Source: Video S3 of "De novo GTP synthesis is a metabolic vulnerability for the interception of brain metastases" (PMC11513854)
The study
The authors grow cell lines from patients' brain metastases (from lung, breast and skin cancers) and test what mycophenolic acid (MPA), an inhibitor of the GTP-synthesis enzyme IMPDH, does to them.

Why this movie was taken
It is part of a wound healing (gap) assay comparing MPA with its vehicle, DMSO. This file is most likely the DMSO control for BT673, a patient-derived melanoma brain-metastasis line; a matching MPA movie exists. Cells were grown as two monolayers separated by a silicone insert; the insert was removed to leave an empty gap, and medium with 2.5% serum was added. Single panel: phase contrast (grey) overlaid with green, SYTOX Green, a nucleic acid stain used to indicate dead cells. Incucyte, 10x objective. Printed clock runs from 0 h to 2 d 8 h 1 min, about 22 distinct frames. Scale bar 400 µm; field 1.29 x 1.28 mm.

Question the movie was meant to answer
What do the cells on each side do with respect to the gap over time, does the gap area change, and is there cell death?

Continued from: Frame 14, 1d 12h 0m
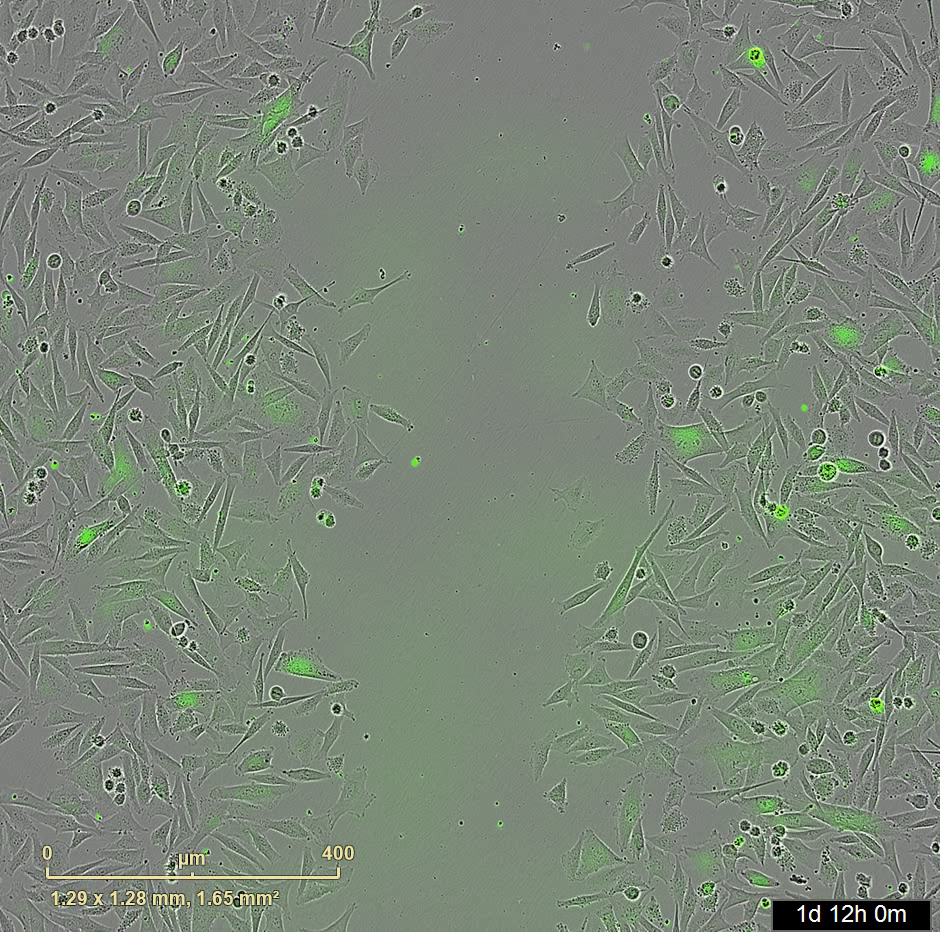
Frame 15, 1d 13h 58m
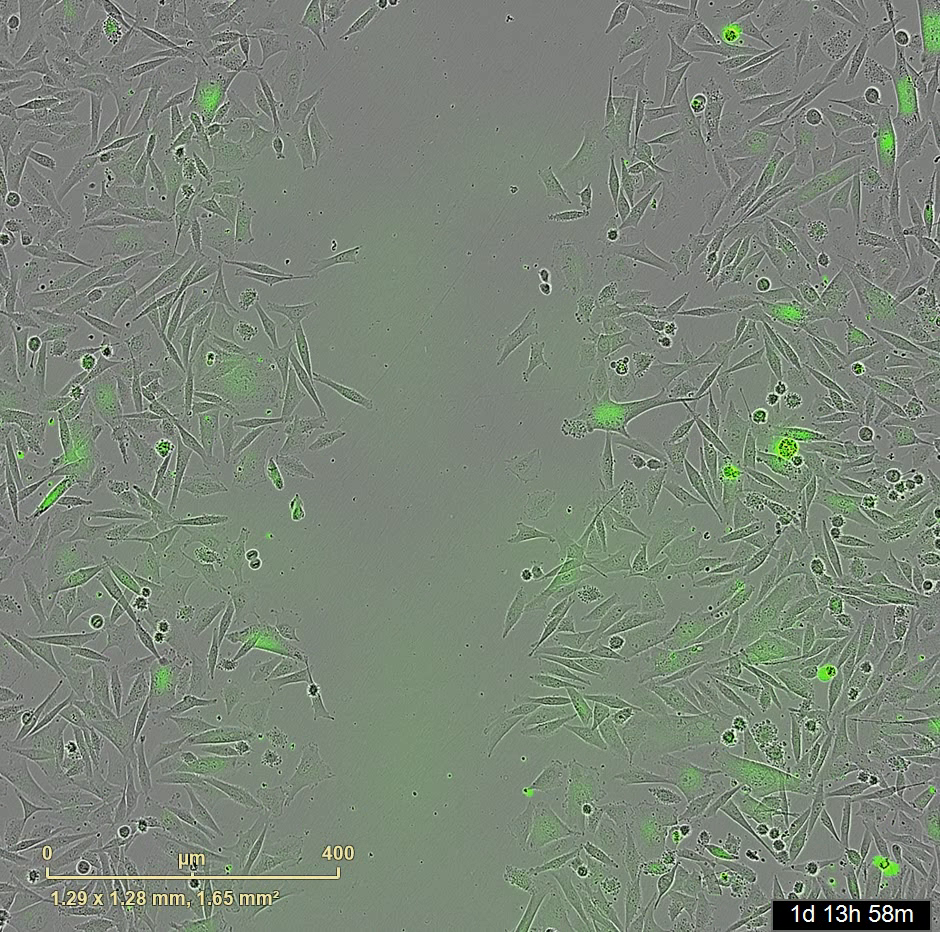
The cells are still closing the gap through scattered local advances, with division at both borders. Substrate debris shows a field shift of roughly 80 µm, mostly across the gap; allowing for that, individual leaders gained about 15-45 µm, but several flat outliers stayed put. The gap now spans roughly 235-380 µm, with a little over half its starting area left.

One edge spindle on the side that invaded first has apparently become a tight rounded pair, and so has a spindle at the opposite border. These are probably divisions, which briefly halt migration before daughters can respread. Nearby on the first side, the large cell with diffuse signal has moved about 40 µm further, with a broad front and a long tapered rear. This fits adhesion in front and delayed rear retraction, and supports its viability.

Two rounded clusters with compact signal at the opposite edge appear to have given way to elongated, still-stained cells. If they are the same cells, the compact signal there overcounted death. The brightest dead body remains near its site, with no clear overall rise.

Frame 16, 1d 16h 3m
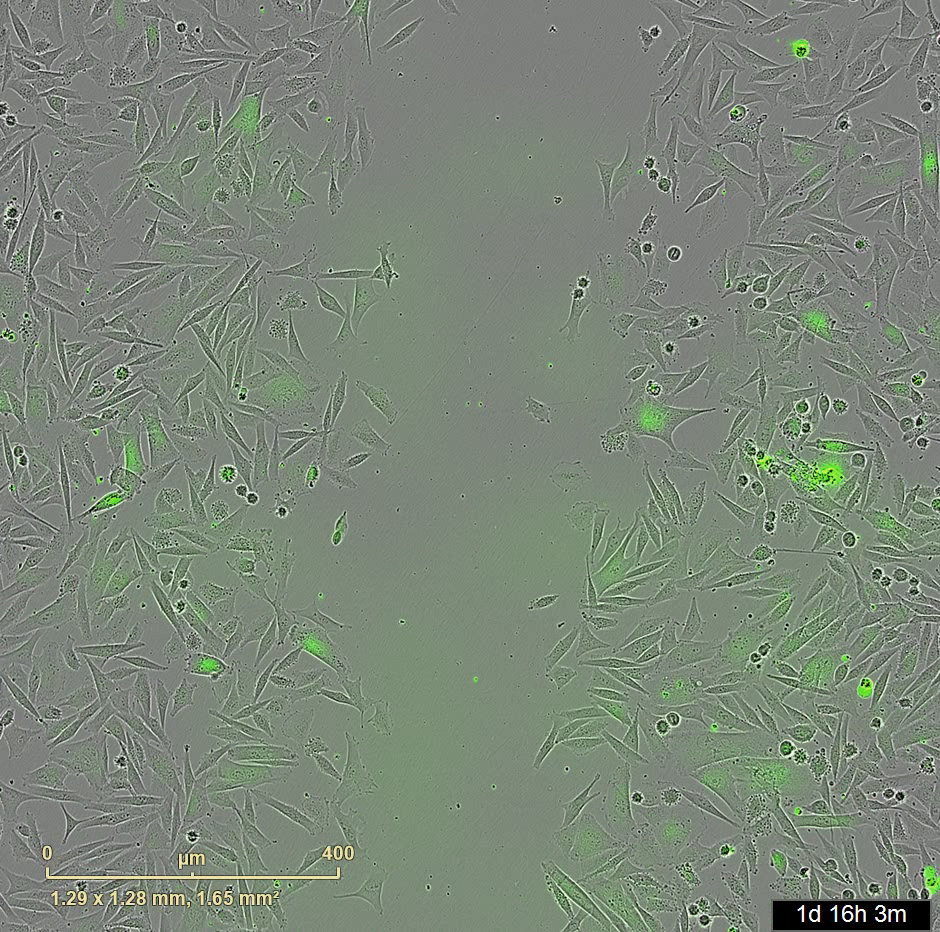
The cells keep narrowing the gap piecemeal, to roughly 210-390 µm, while continuing to divide. Allowing for a whole-field shift of about 60 µm, most border cells gained little. One spindle on the side that invaded first probably advanced 30-60 µm into the gap as a flat, isolated cell. A cell behind that border now shows a dark metaphase-like bar. A rounded pair at the opposite edge is gone and elongated cells lie nearby, probably respread daughters.

The large cell with diffuse signal paused, but its long rear pulled in by about 40 µm. This supports the delayed retraction I proposed: the front gained ground first, then rear adhesions released, probably under actomyosin tension.

The long-lived bright dead body is still compact but has moved about 30 µm. Its larger stained neighbour, farther from the gap, and granular cells between the two now overlap in a ragged patch of SYTOX Green signal. Surrounding cells have probably displaced and crowded this material together, since the original body has kept its shape. The patch spreads signal without clearly showing new death, which remains a minority.

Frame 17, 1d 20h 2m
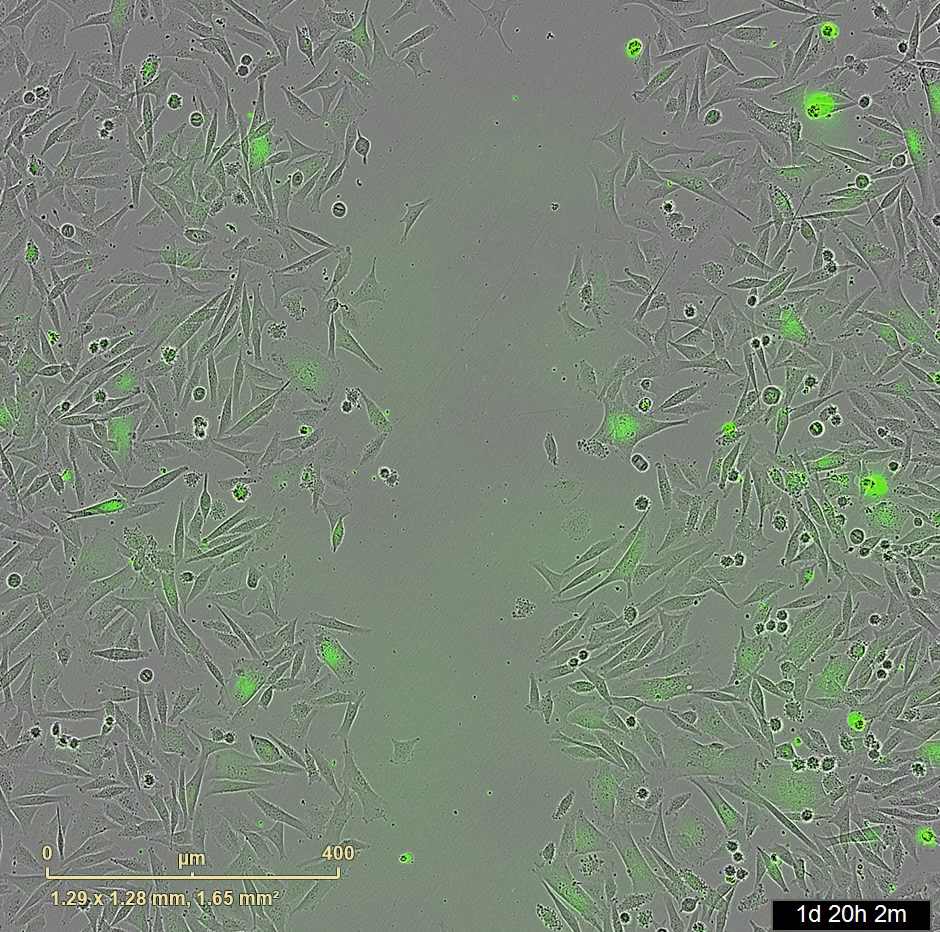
The cells are still adding division to uneven migration, and the gap is now roughly 200-330 µm wide, about half its starting area. The field barely shifted. One or two spindle or flat cells stand detached ahead of the side that started later. On the side that invaded first, the large cell with diffuse signal has carried its body and tapered rear about 35-40 µm toward the gap, consistent with rear adhesions releasing as the cell moves.

An oval cell at that border shows two parallel dark bars, probably chromosomes separated in anaphase, and a cell at the opposite edge shows a metaphase-like bar. The metaphase-like cell from 1d 16h is gone. Beaded, partly spread cells lie nearby, possibly its daughters, so beading alone is weak evidence of death.

The ragged patch has resolved into a bright round body, a compact stained body and granular cells, which fits overlapping material being displaced by moving cells. Another bright body with a halo has appeared elsewhere on that side. Bright compact SYTOX Green bodies have risen from about five to about ten in the field, the first clear increase. Drifting bodies could contribute, and they remain a minority.

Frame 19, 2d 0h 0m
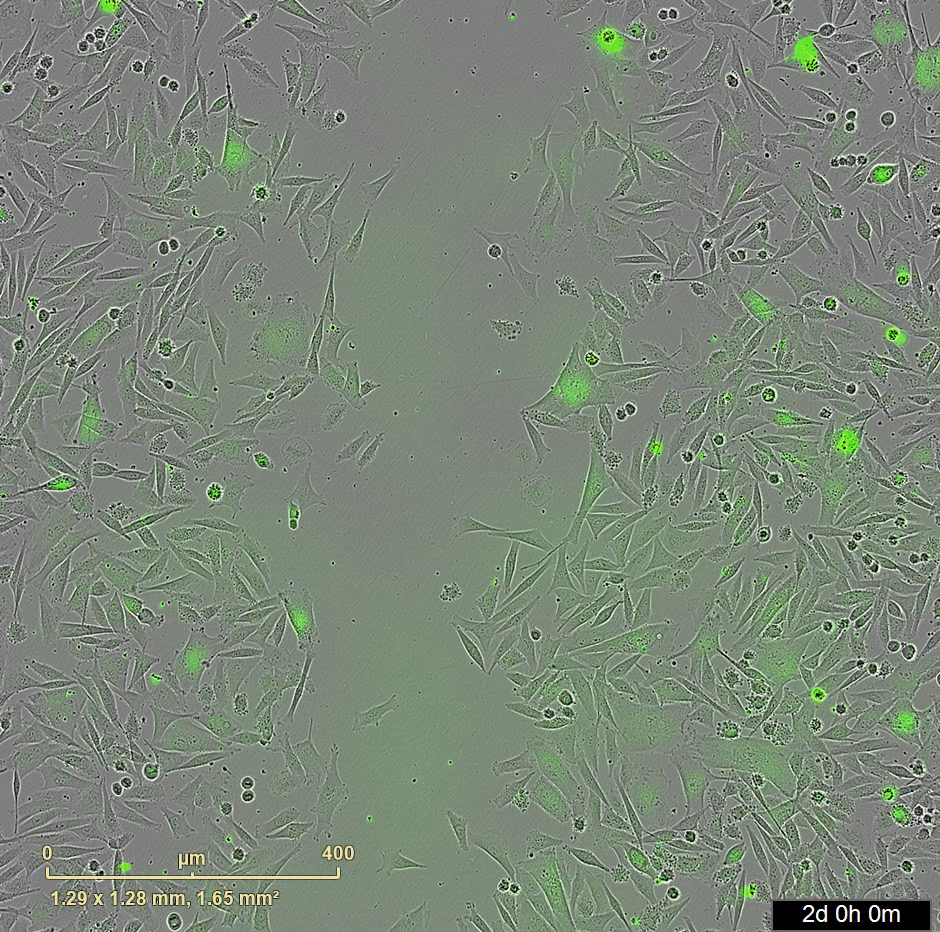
Both populations are still closing the gap through individual migration fed by division, and it now spans roughly 150-310 µm. After 1d 22h the field shifted by about 65 µm, mostly across the gap; allowing for that, scattered leaders on the side that invaded first gained about 30-60 µm, and that front about 30 µm on average against about 15 µm opposite. The large cell with diffuse signal crept less than 10 µm toward the gap, so its earlier run has slowed.

Division is clearly feeding the edges. The anaphase-like cell has split into two rounded cells by 1d 22h, supporting that reading. At the opposite border, a beaded, rounded pair flattened within two hours and became two parallel spindles, probably sister cells re-forming adhesions. Beading can therefore be a respreading stage.

One weakly stained edge spindle there has shrunk into compact, SYTOX Green-positive bodies, probably dying, though recent division is possible. A stained body has left the gap, and compact signal remains a minority, at about the level of four hours before.

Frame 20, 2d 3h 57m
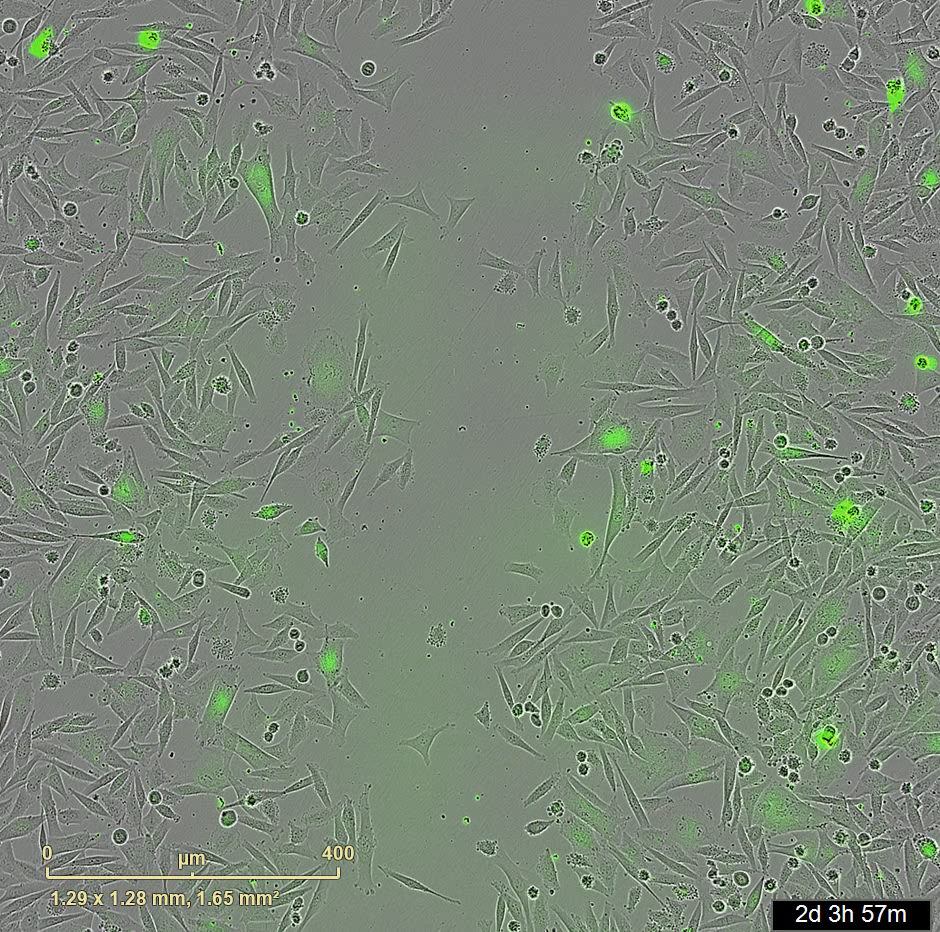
The cells on both sides keep crawling singly and dividing, and the gap now spans roughly 100-290 µm. The field shifted by about 60 µm; allowing for that, both borders made local gains. Spindles on the side that started later reach perhaps 40-60 µm farther forward, and opposite them one beaded, isolated cell moved about 60 µm into the gap while some neighbours fell back. Another isolated cell in the gap moved about 25-30 µm and became multipolar, as if probing with competing protrusions. The large cell with diffuse signal on the side that invaded first slipped back by 10-15 µm, so its run has stalled.

Tight rounded pairs persist at and behind the edges, indicating continued division. The stained bodies I read as a probably dying edge spindle have apparently become two separate, still-stained spindles, so division is now the better reading. The sister spindles nearby remain spread.

A compact SYTOX Green-positive round body is newly present at the first-invading edge. Flat cells beside it survive, so it may have drifted in or be a fresh death. Bright compact bodies have become somewhat more numerous across the field, yet remain a minority.

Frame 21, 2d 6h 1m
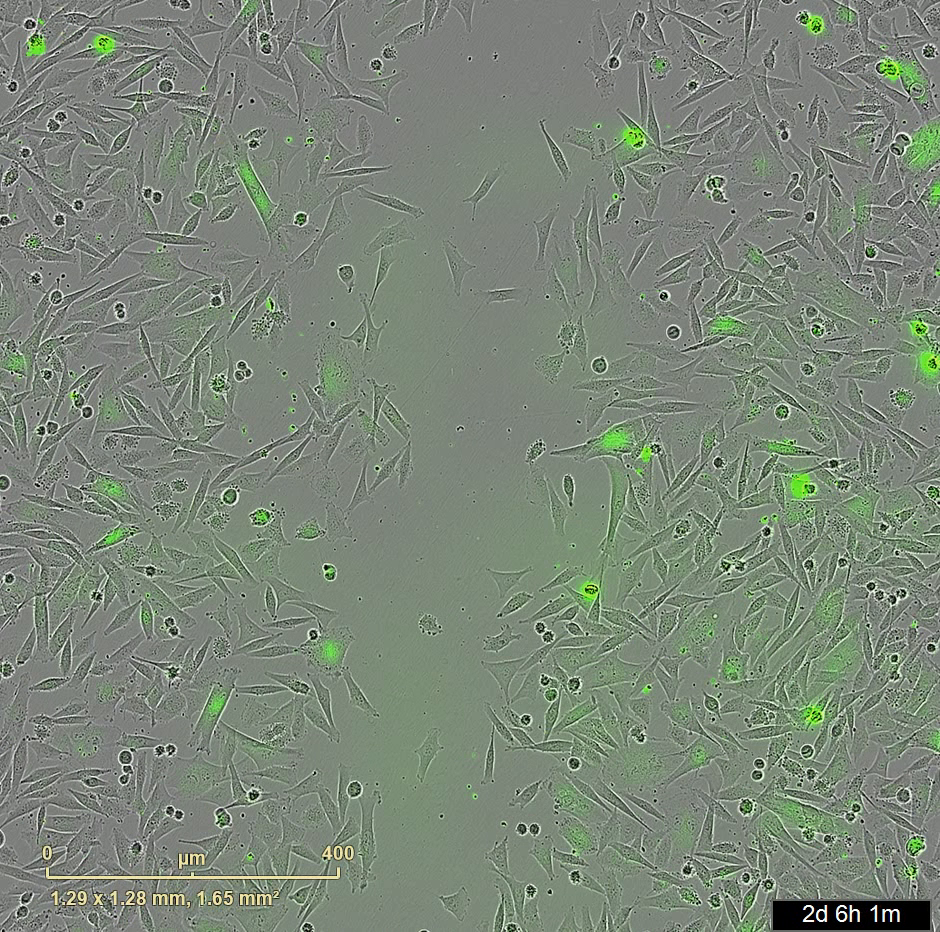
The cells are now reaching each other across the narrowest stretch of gap. With substrate debris almost unmoved, the displacements are real. One leader from the side that started later probably went about 45 µm farther, while a spindle that probably came from the opposite side stands mid-gap. A beaded cell beside it seems to have flattened into another spindle. Cells from opposing fronts are thus tens of micrometres apart, but elsewhere roughly 140-260 µm stays open, and about a third of the starting area remains, so closure is still by scattered individuals.

Smooth rounded cells and a new pair near the borders indicate continued division. The multipolar cell in the gap has narrowed but barely moved.

Of the two stained spindles I read as products of division, one has rounded into a compact, SYTOX Green-positive body, while the other stays spread. Re-entry into mitosis so soon is unlikely, so stress or dying is plausible for the rounded one. Another stained spindle nearby has rounded with a beaded margin. The bright body at the first-invading edge travelled about 70 µm and others moved in different directions, favouring loosely attached dead material over fresh deaths. Compact signal remains a minority.

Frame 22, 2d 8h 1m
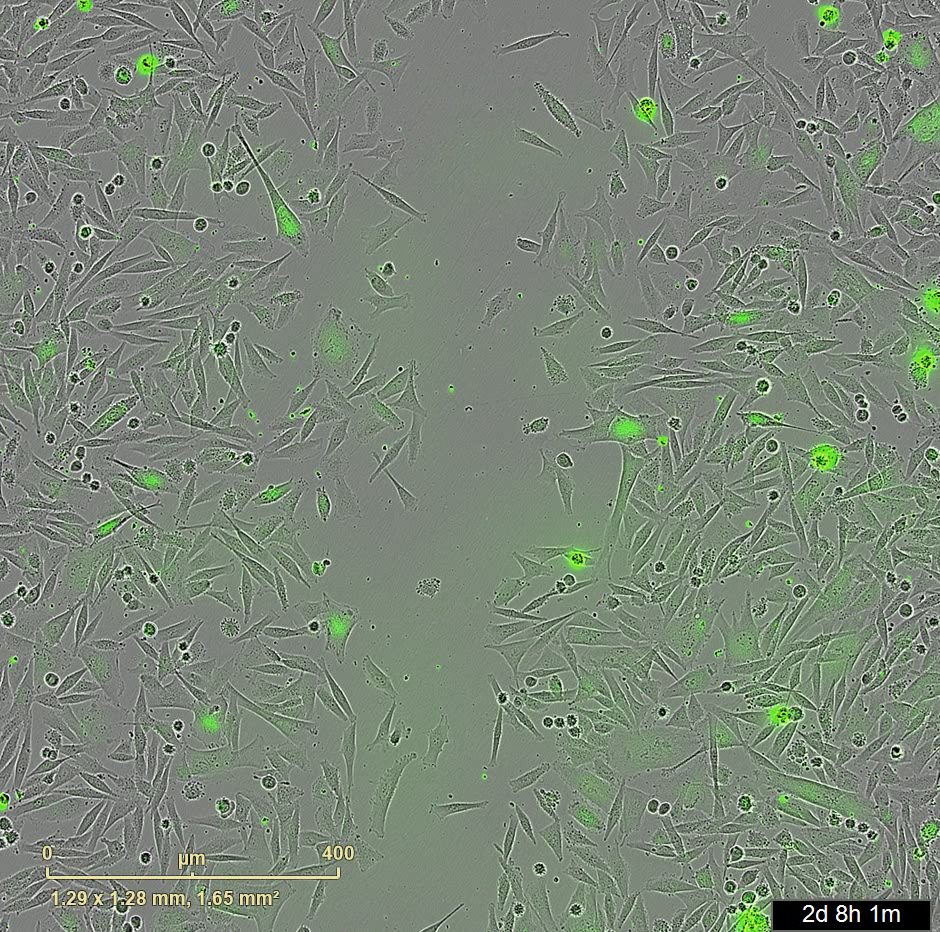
The two populations end the movie close but not joined, probably because cells that cross the gap singly turn and separate instead of building a lasting bridge. The field shifted about 30 µm, mostly along the gap. Allowing for that, the mid-gap spindles I described as reaching each other have dispersed: one has probably become beaded, and a beaded cell stands where others were. The nearest approach is now farther along the gap, where scattered cells are only about 35-45 µm apart; elsewhere up to about 240 µm stays open, against 500 µm at the start, and roughly 30% of the original gap area remains. Weak cell-cell adhesion and frequent turning probably explain this.

Behind the front that started later, a long cell with diffuse signal moved its body about 80 µm, mostly along the border and only about 30 µm toward the gap, while its thin tail stayed put, again front first, rear later.

Tight rounded pairs show that division persists to the end. The beaded stained spindle from two hours ago has respread, while the compact one near it stays rounded and is more probably dying. The large SYTOX Green body at the field's edge probably came into view with the shift, and a smeared one now coincides with a round granular cell, probably dead. Compact signal has risen since 1d 16h but remains a minority, so death has not stopped closure.

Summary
The cells fill the gap by crawling individually while division supplies more cells; no cohesive sheet advances. At 0 h, two loosely packed populations of spindle-shaped and polygonal cells faced each other across about 500 µm. During the first 6 h they mainly divided and rearranged. The denser population invaded first, by 12 h; both fronts then stood still from 14 to 20 h before closing again. Measured against marks on the substrate, the first side advanced about 250 µm in all and the other about 160 µm. Average width fell to about 480 µm by 20 h, 330 µm by 1d 12h, 275 µm by 1d 20h and 160 µm by 2d 8h, when the nearest opposing cells were 35-45 µm apart. Leaders often paused, turned or separated from neighbours, so close approaches around 2d 6h did not become a lasting bridge. Metaphase-like bars, an anaphase-like cell and rounded pairs that respread show that division continued throughout, including at the borders. Crowding probably biased movement outward, with actin-driven protrusion and delayed rear release moving cells, though the movie does not show those molecules. Compact SYTOX Green signal stayed in a minority but rose after 1d 16h.

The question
Cells from both sides enter the gap, and its area shrinks to roughly 30% of the start without reaching zero (about 75% at 1d 0h, 57% at 1d 12h, 41% at 2d 0h). It answers the death question partly. Bright compact bodies number about five in the field until 1d 16h, about ten at 1d 20h and about 15 at the end, among populations that also grew denser. Some stained bodies drifted or later appeared spread, and no death fraction was counted. The movie cannot separate migration from proliferation or confirm the presumed DMSO label. In the companion movie, presumably MPA, the gap keeps about two-thirds of its area over the same time. That fits slower closure, but the field is sparser, its gap starts narrower and it carries no label either.

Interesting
1. Very large cells with diffuse signal persist, change shape and crawl; one advanced about 90-100 µm by 1d 12h. They may be viable polyploid cells; giant cells in other tumour lines can stay viable and metabolically active (PMC5923373). I am fairly sure they are alive, unsure about ploidy. Nuclear staining, DNA-content measurement and an unstained control for autofluorescence would test this, followed by tracking their survival under MPA.

2. Edge cells round up, divide and respread as possible new leaders, as in the pair that became parallel spindles by 2d 0h. Division may therefore supply invading cells directly. Confidence is moderate because lineages were inferred between frames. H2B-reporter tracking every 5-10 min, with and without a division blocker, would test it.

3. Beaded, rounded cells sometimes flatten, and some stained bodies apparently become spindles, as at 1d 14h and 2d 8h. Beading may be a reversible post-mitotic state, and compact signal may overcount death. I am moderately confident about beading, less so about signal. Caspase and annexin V reporters with single-cell tracking would separate respreading from dying.

